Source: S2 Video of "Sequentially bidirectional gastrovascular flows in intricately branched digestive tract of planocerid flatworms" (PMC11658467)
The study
The authors collect wild Paraplanocera oligoglena from tidal pools in Taiwan, feed them clam meat stained overnight with a dye, and film the living animals to see how the highly branched digestive system handles food. The branches run from the pharynx toward the body margin and become narrower as they fork.

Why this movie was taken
It is a time-lapse view of the digestive tract in a live, intact worm after it ate bait dyed with methylene blue. Blue marks stained food inside the digestive tract; the rest of the body is semi-transparent. According to the methods, such clips show the ventral side of worms in a transparent glass tank. Single panel, colour, close-up of part of the body including its margin. 120 s of continuous recording is played in 60 s (2 times speed). No clock or scale bar; the magnification is not given.

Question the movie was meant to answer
Does the dyed content of the branches move after feeding, and do the branches change in width or shape; if so, where, in what direction and with what timing?

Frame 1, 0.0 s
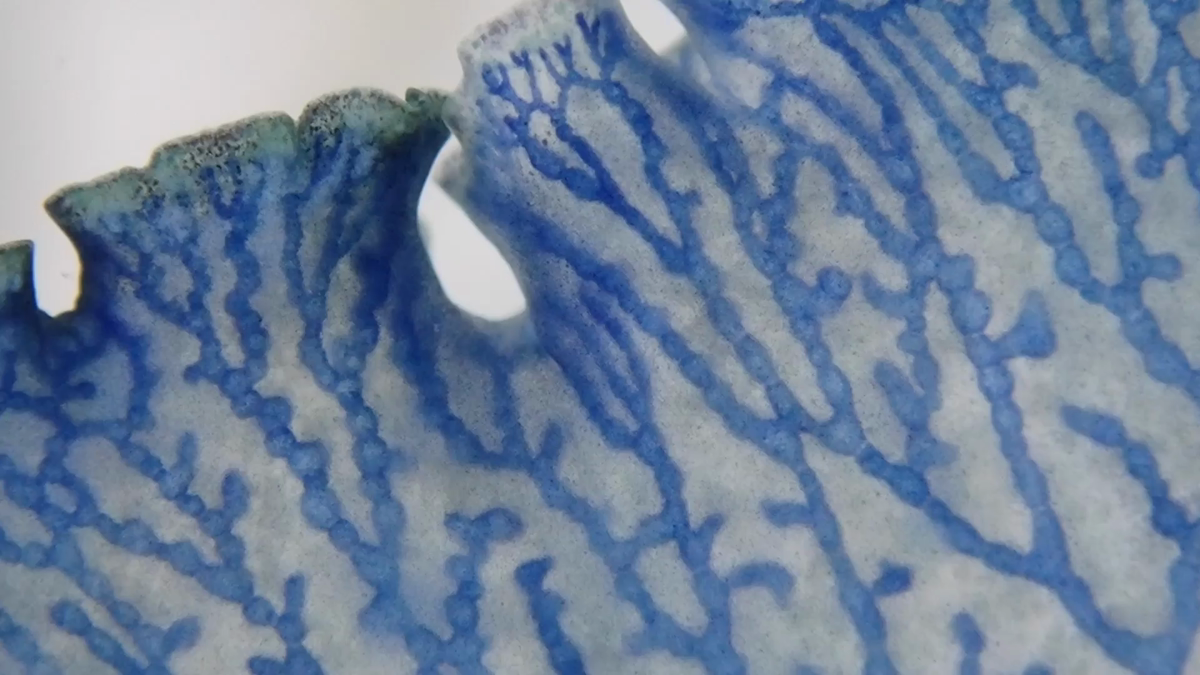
The worm has a blind gut that also does much of the work of a circulation. In polyclads generally, a muscular pharynx takes in food and passes it to a central intestine, whose forking branches carry it through the solid parenchyma. With no blood vessels and no anus, nutrients must come close to every tissue through these tubes, and residues leave by the mouth. The gastrodermis lining them digests and absorbs; muscle around the branches and cilia on their lining are both candidate pumps. The dyed clam meal tests whether branches actively squeeze and shuttle their contents, or simply fill.

Here the meal has already spread far: methylene blue fills the network from the wide inner trunks to fine twigs just short of the pigmented, ruffled body margin. Many branches are beaded, with swellings separated by narrow necks, while some trunks are smoother and short side pockets end blindly. The necks could be rings of contracted muscle or fixed anatomy; only their movement will tell. Dye could also be partly inside gastrodermal cells rather than free in the lumen. The margin is folded, stacking stained branches beside the gap, so darker stain there probably reflects overlapping or crowded tissue rather than more food.

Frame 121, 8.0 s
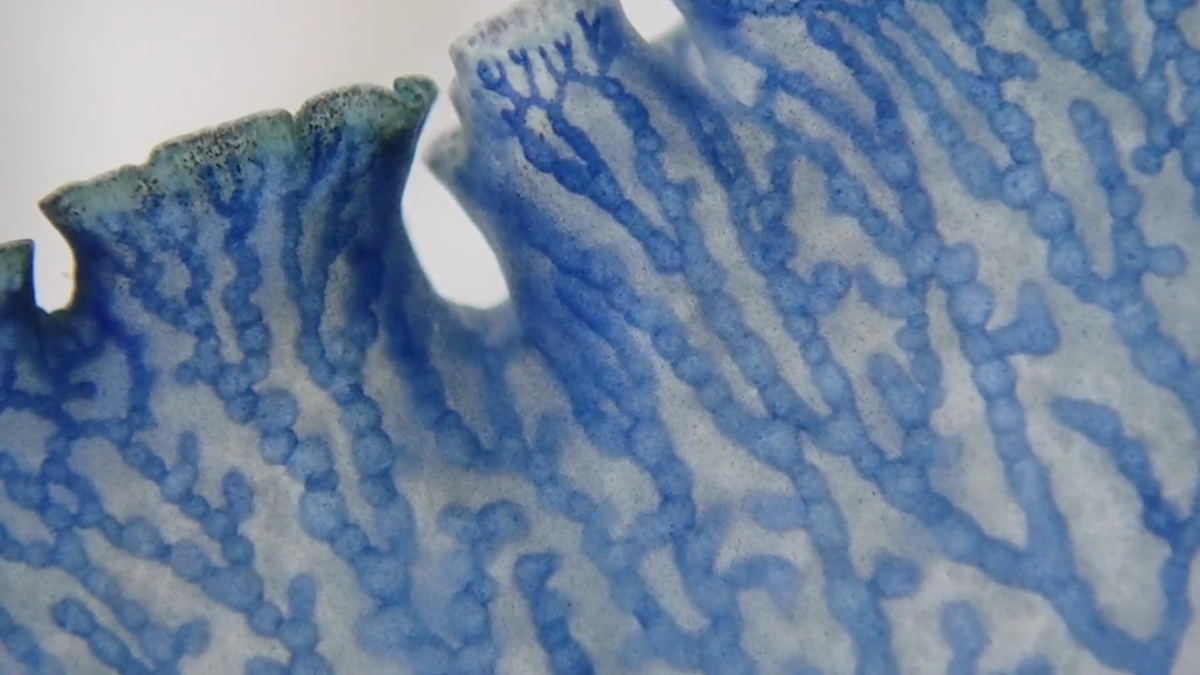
The branches dilate in an order that runs from deep to marginal, as if fluid arrives from the central intestine. The deep junction, where the two long inner trunks meet, already widens by about a third in the first 2-3 s. The middle of those trunks follows over about 3-6 s, and the beaded chains under the pigmented fold round up between about 5 and 8 s. Beads leading toward the margin become nearly spherical while many necks stay narrow, so the necks probably mark sites where muscle or fixed anatomy resists stretch. The finest marginal twigs change least so far. Some tissue goes soft-focus, which exaggerates width there, but sharply focused beads enlarge too.

Branch points barely shift, so shortening of the body cannot explain the widening. The marginward order suggests that upstream pressure fills each stretch in turn as its muscle relaxes, although the source lies outside the view and no particle shows flow. The swollen branches look paler, consistent with less-stained fluid entering, or with a stained gastrodermis stretched thinner. At the very end, the deepest branch at the edge of the view begins to narrow while stretches nearer the margin are still full. Separately, the marginal fold draws away from its neighbour, opening the gap, probably through body-wall muscle.

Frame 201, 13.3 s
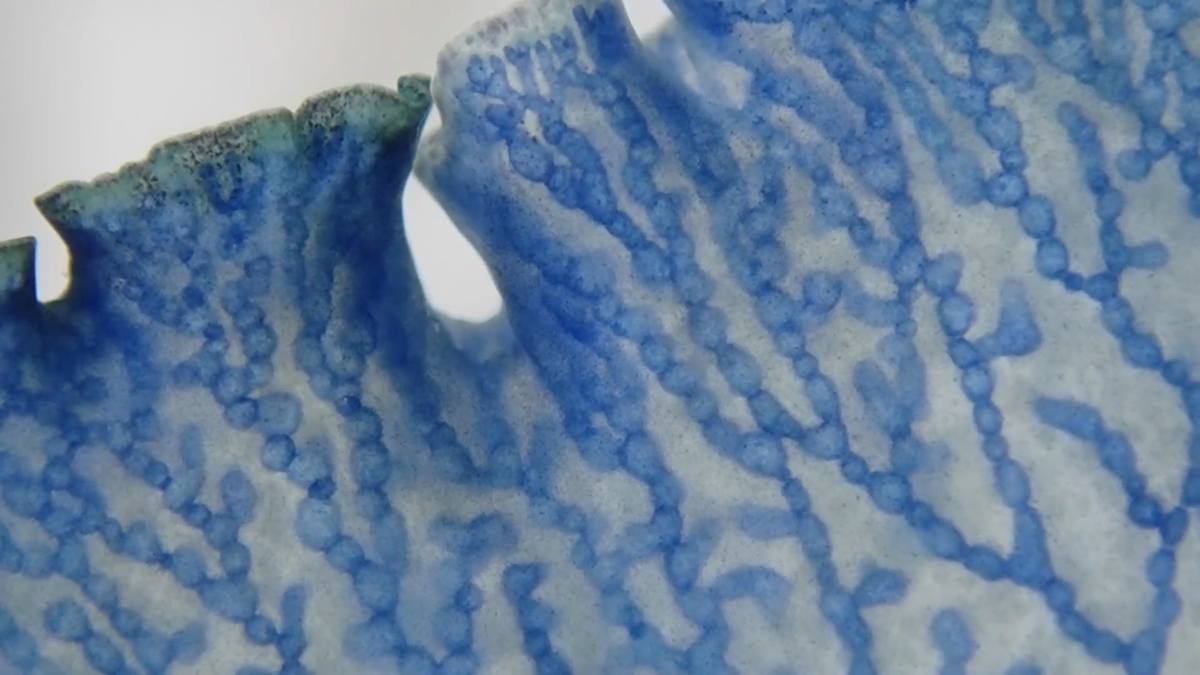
The gut now sends a constriction toward the margin behind the dilation, the order expected of outward peristalsis. The deepest branch at the edge of the view narrows first, the deep junction follows at about 8.5 s, the middle of the long trunk at 9-10 s and its outer part around 10 s. The trunk leading toward the pale lobe narrows in the same order, from about 9.6 to 11 s, and a neighbouring trunk farther from the gap from about 10 to 13 s. Previously smooth walls become chains of beads while courses and branch points hold, which points to rings of muscle contracting, rather than the purely fixed anatomy left open earlier, although their sites may be preset.

Ahead of the squeeze, marginal branches fill: from about 8 to 11 s thin, dark twigs beside the fold gap swell into paler, rounded beads, so the outermost network, which changed least before, now gains volume. Deep stretches tightening as marginal ones swell suggest that contents move marginward, which would carry food to the finest twigs; no particle can be followed, and some may return inward. Blind side pockets change less, and the chains under the pigmented fold stay swollen, so the squeeze is not uniform.

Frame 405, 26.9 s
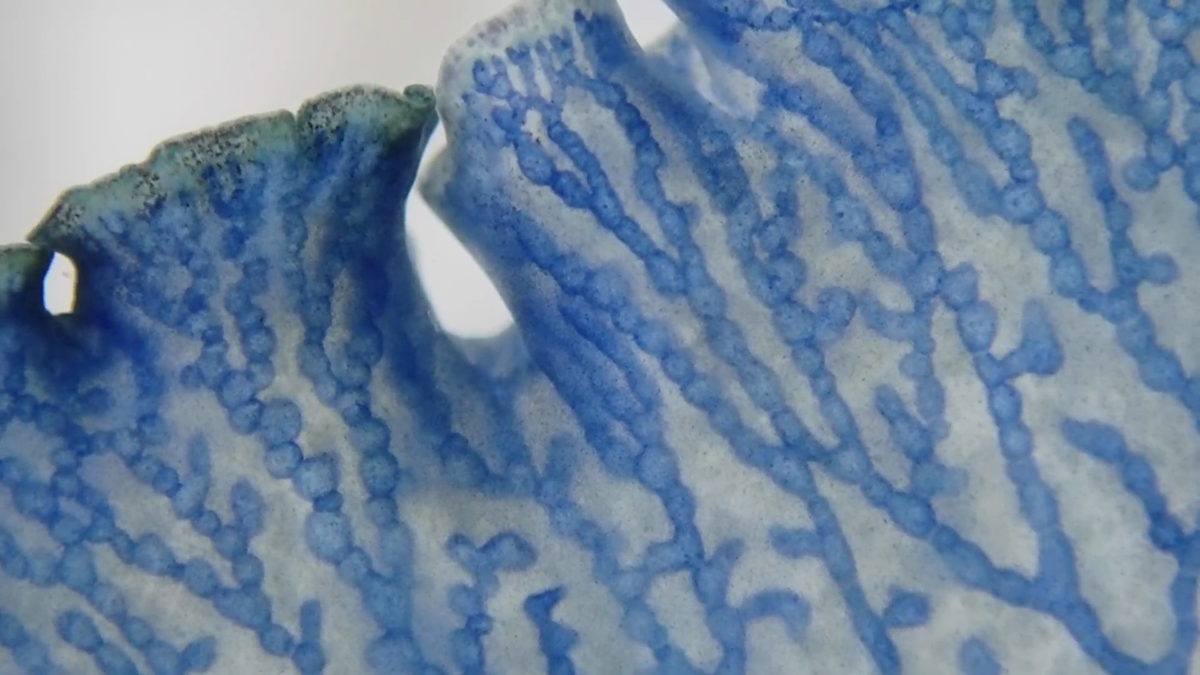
The gut reverses the pattern of the last interval: the deeper trunks relax and refill, then marginal branches tighten. By about 18 s, trunks farthest from the margin are losing their beads, and by 26.9 s several are thick and almost smooth. Necks that form and then vanish within seconds strengthen the case for reversible muscle rings there. Beside the fold gap, pale, swollen beads stay full until about 18 s, then narrow gradually into darker chains, as expected if they expel fluid while their stained lining crowds together.

Contents therefore probably move back inward, making this a tidal exchange that could mix food and bathe the gastrodermis repeatedly. But the trunks begin widening before the margin clearly narrows, so some of their early volume probably comes from elsewhere, and no particle shows direction. Across the fold gap, many chains keep their beads and necks, so control looks regional. Late on, another marginal fold meets its neighbour and closes a notch, a separate body-wall movement.

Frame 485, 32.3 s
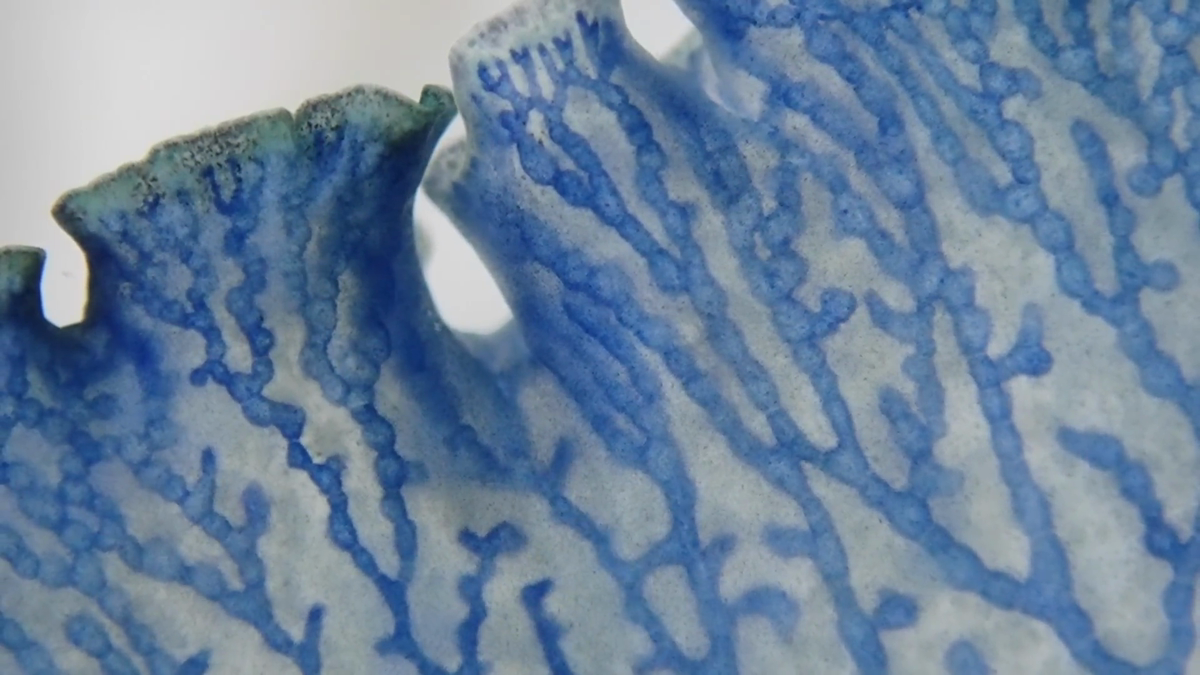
A constriction now travels inward along a branch in the lobe between the fold gap and the recently closed notch, opposite in direction to the marginward squeeze of 8-11 s. Fine marginal twigs tighten by about 28 s, the adjoining chain follows at 29-30 s, and its large pale beads stay round until about 30.5 s, then collapse within a second or so into a narrow, dark, kinked tube. Muscle rings probably contract in sequence, pushing fluid toward the central intestine, although no particle shows the flow and the receiving region lies out of view. Darkening fits stained lining bunching around a smaller lumen.

The wave is not uniform: the neighbouring chain narrows in its deep part while its marginal beads stay swollen, and nearby chains beyond the notch remain full. Just below the gap a trunk begins to slim at about 32 s, while trunks farther across the gap stay wide and mostly smooth. Regions therefore contract on separate schedules, and the same tubes may be pumped in either direction at different times. The notch reopens, showing that the marginal contact was brief.

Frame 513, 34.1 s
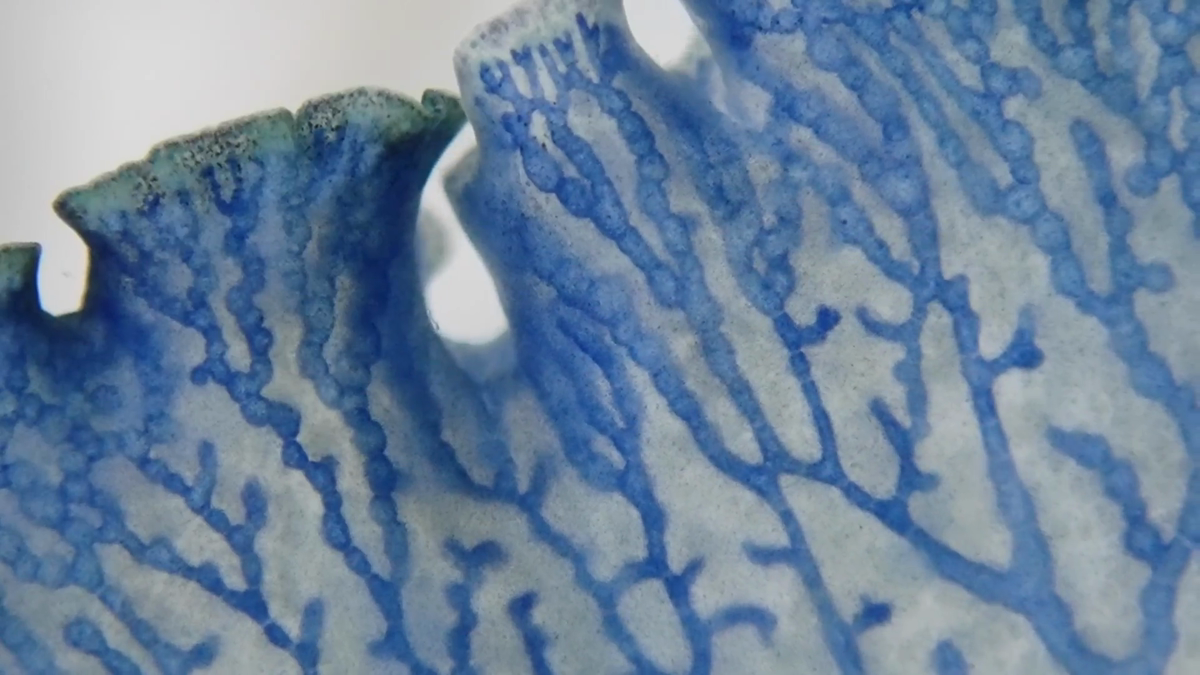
The gut now squeezes the inner trunks across the fold gap, which had been wide and mostly smooth. The trunk just below the gap is clearly slimmer by about 32.5 s, the forks beside it follow by 33 s, the outer half of the trunk leading to the deep junction by 33.6 s, and the outer part of the long trunk by 34.1 s. The squeeze therefore spreads sideways between neighbouring branches and at the same time inward along each, probably as a shared muscle or nerve response, although passive emptying into a common trunk is also possible.

Blind side pockets also shrink into thin, dark stubs, so the relative quiet they showed earlier does not hold here; they probably expel their contents into the parent branch. Many tubes slim fairly evenly, suggesting contraction along whole lengths as well as at necks. Marginal beads in the same region stay full without obvious swelling, whereas the widest deep junction not only stays broad but widens by roughly a tenth as the branches feeding it collapse. That opposite change suggests that it receives displaced fluid, though no particle shows this. In the neighbouring lobe, the recently collapsed chain begins to round up again, suggesting quick relaxation and refilling.

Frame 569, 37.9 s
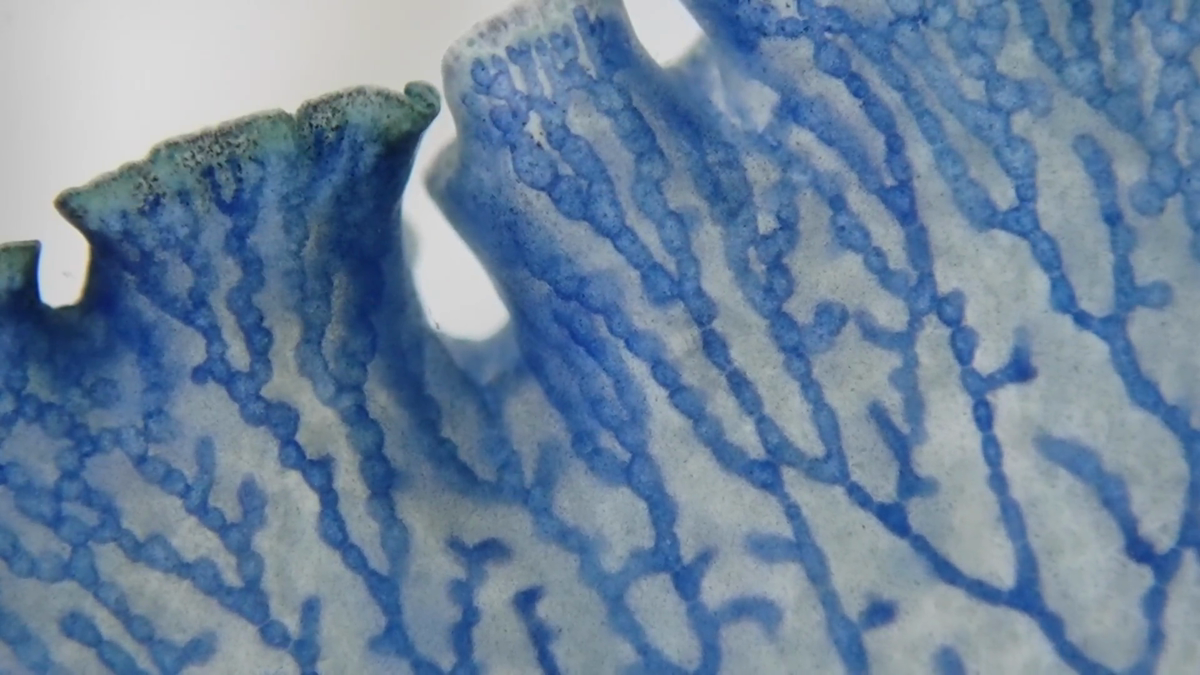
The squeeze runs inward down the long trunk and into the broad deep junction, while branches that tightened first begin to refill. The trunk's outer part has narrowed by about 34.1 s, its middle by 34.5 s, and the junction, which seemed to be receiving fluid, collapses between about 34.7 and 36 s into a narrow, dark fork. The smooth trunk becomes a chain of beads, again consistent with reversible muscle rings closing in sequence. The next trunk away from the gap swells by roughly a tenth at about 36 s, just as the junction empties, then is narrow by 37.9 s. Some of the displaced fluid may pass into it before it contracts in turn, extending the sideways sequence, though no particle shows this and the deep intestine could receive much of it.

Behind the squeeze, trunks below the gap thicken and grow paler, and intermediate branches round into beads. One blind pocket swells again while another stays a dark stub, supporting branch-by-branch control. Several marginal beads also enlarge slightly, so some fluid may move outward. The pigmented fold edge curls away from its neighbour, opening the gap through separate body-wall movement.

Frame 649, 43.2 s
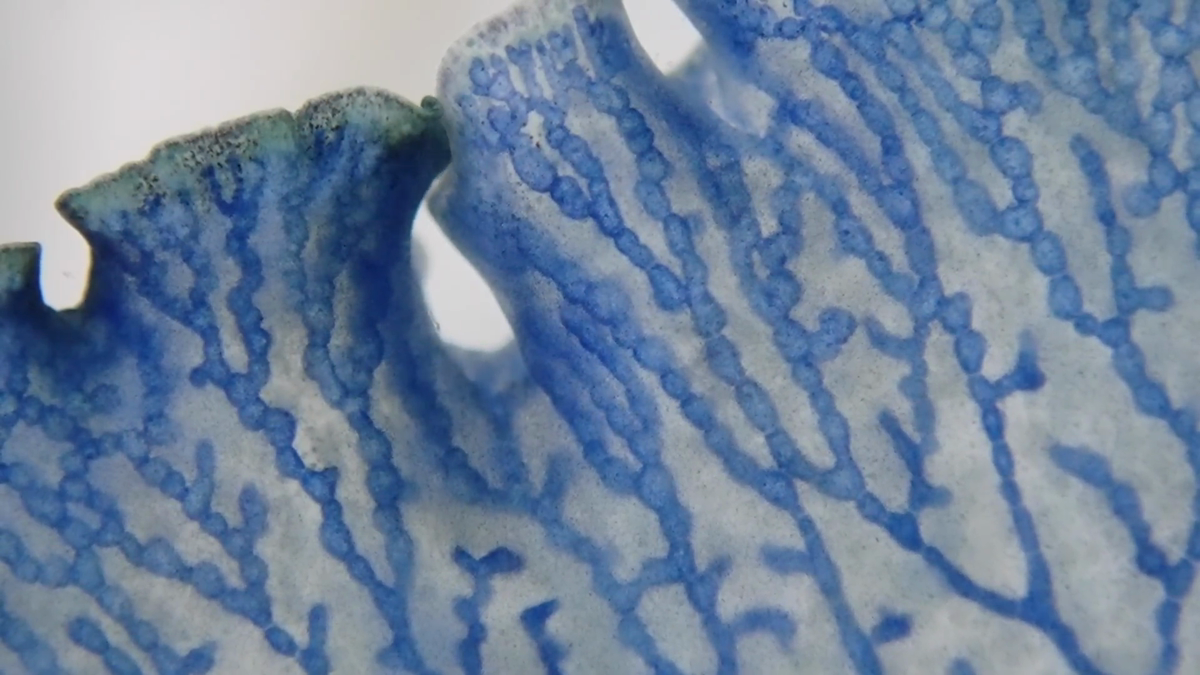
The intermediate branches across the fold gap refill while the deeper trunks they join stay tight. Over about 5 s, thin, dark chains round into paler beads, and this includes chains farthest from the gap, whose beads leading toward the margin enlarge clearly. The refill is gradual, whereas the earlier collapses took about a second; active contraction followed by slower relaxation and filling would produce that difference.

The broad fork that collapsed earlier remains a narrow, dark tube. It therefore either still conducts fluid through a small lumen or partly isolates the outer network, allowing contents there to redistribute. Beads nearest the margin stay full and some enlarge slightly, so they do not obviously supply the refill; its source and direction remain unresolved. Blind pockets below the gap also stay shrunken, again suggesting local control.

Separately, the pigmented fold swings back against its neighbour, overlapping it abruptly after about 42 s and closing the gap's outer opening, probably by body-wall muscle.

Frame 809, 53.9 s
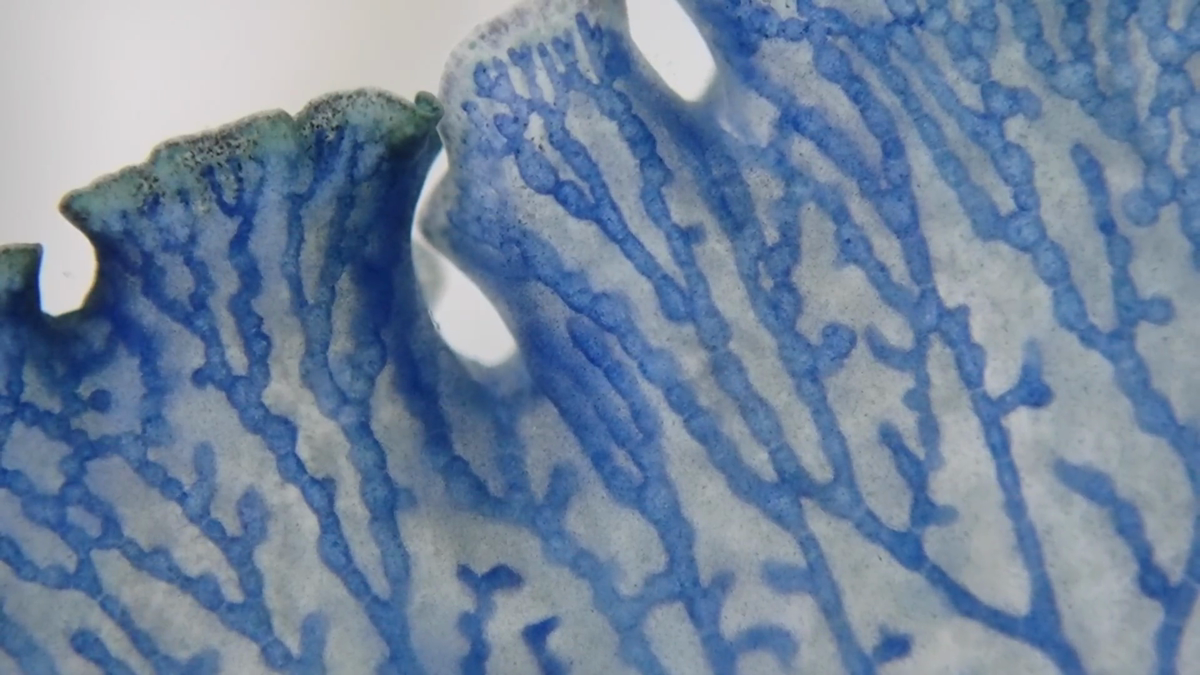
On the pale-lobe side of the gap the gut rests with its deep outlet still narrow, while the chains leading into it lose their necks. Between about 45 and 50 s, separate beads in the intermediate branches merge into smoother tubes, chiefly because the necks widen. Those necks are therefore largely reversible, probably relaxed muscle rings, and opening them would lower resistance to flow. The deep fork that collapsed in about a second has regained only a few percent to a seventh of its width by 53.9 s, so contraction is fast and recovery very slow, or tone is being held.

The interval ends with a new squeeze on the other side, in the meshwork under the pigmented fold farthest from the gap. Its branches narrow from about 52.5 s near the margin to about 54 s at their deepest visible stretch, and its beads become a thinner mesh. Muscle rings again probably contract in sequence toward the central intestine, although no particle shows flow. Twigs at the tip of the pale lobe also slim and darken over several seconds. Sharper focus exaggerates this slightly. One side pocket swells while those below the gap stay shrunken, so control remains local.

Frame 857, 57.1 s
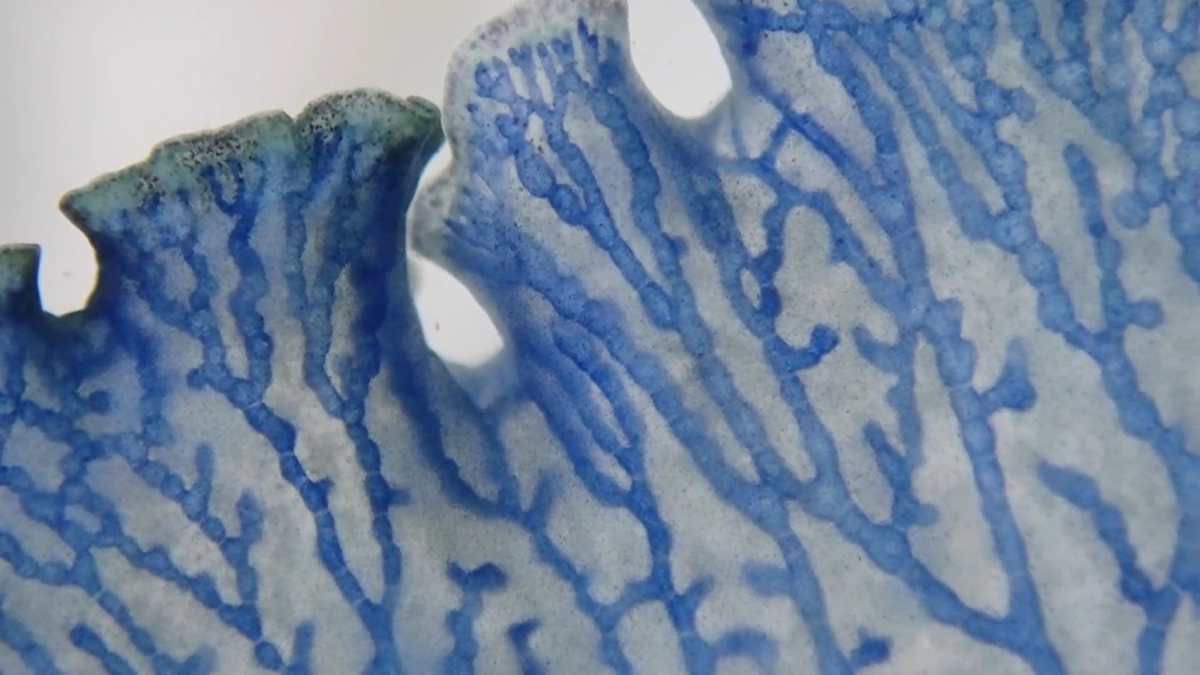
The gut squeezes its trunks around the fold gap again. The trunk just below the gap slims and darkens first, at about 55 s, its outer end ahead of its deeper part. A chain under the pigmented fold beside it narrows into a thin, beaded tube by 56 s, and the forks below the gap collapse between about 55.5 and 57 s. The same trunks collapsed at about 31-33 s, so they contract again after roughly 23-26 s, though two events do not establish a rhythm.

Fine branches below the notch on the far side of the pale lobe also become thin and dark by 57.1 s, and one blind pocket shrinks; sharper focus exaggerates this, but does not account for the forks below the gap. The deep junction farther across, with the long trunk that runs into it, does the opposite: after staying narrow since about 36 s, both widen and grow paler from about 56 s. They probably receive fluid displaced from the branches now emptying, but no particle shows a transfer, and deep intestine could supply it instead. Neighbouring regions thus remain in opposite phases. The notch opens wider, probably through body-wall muscle.

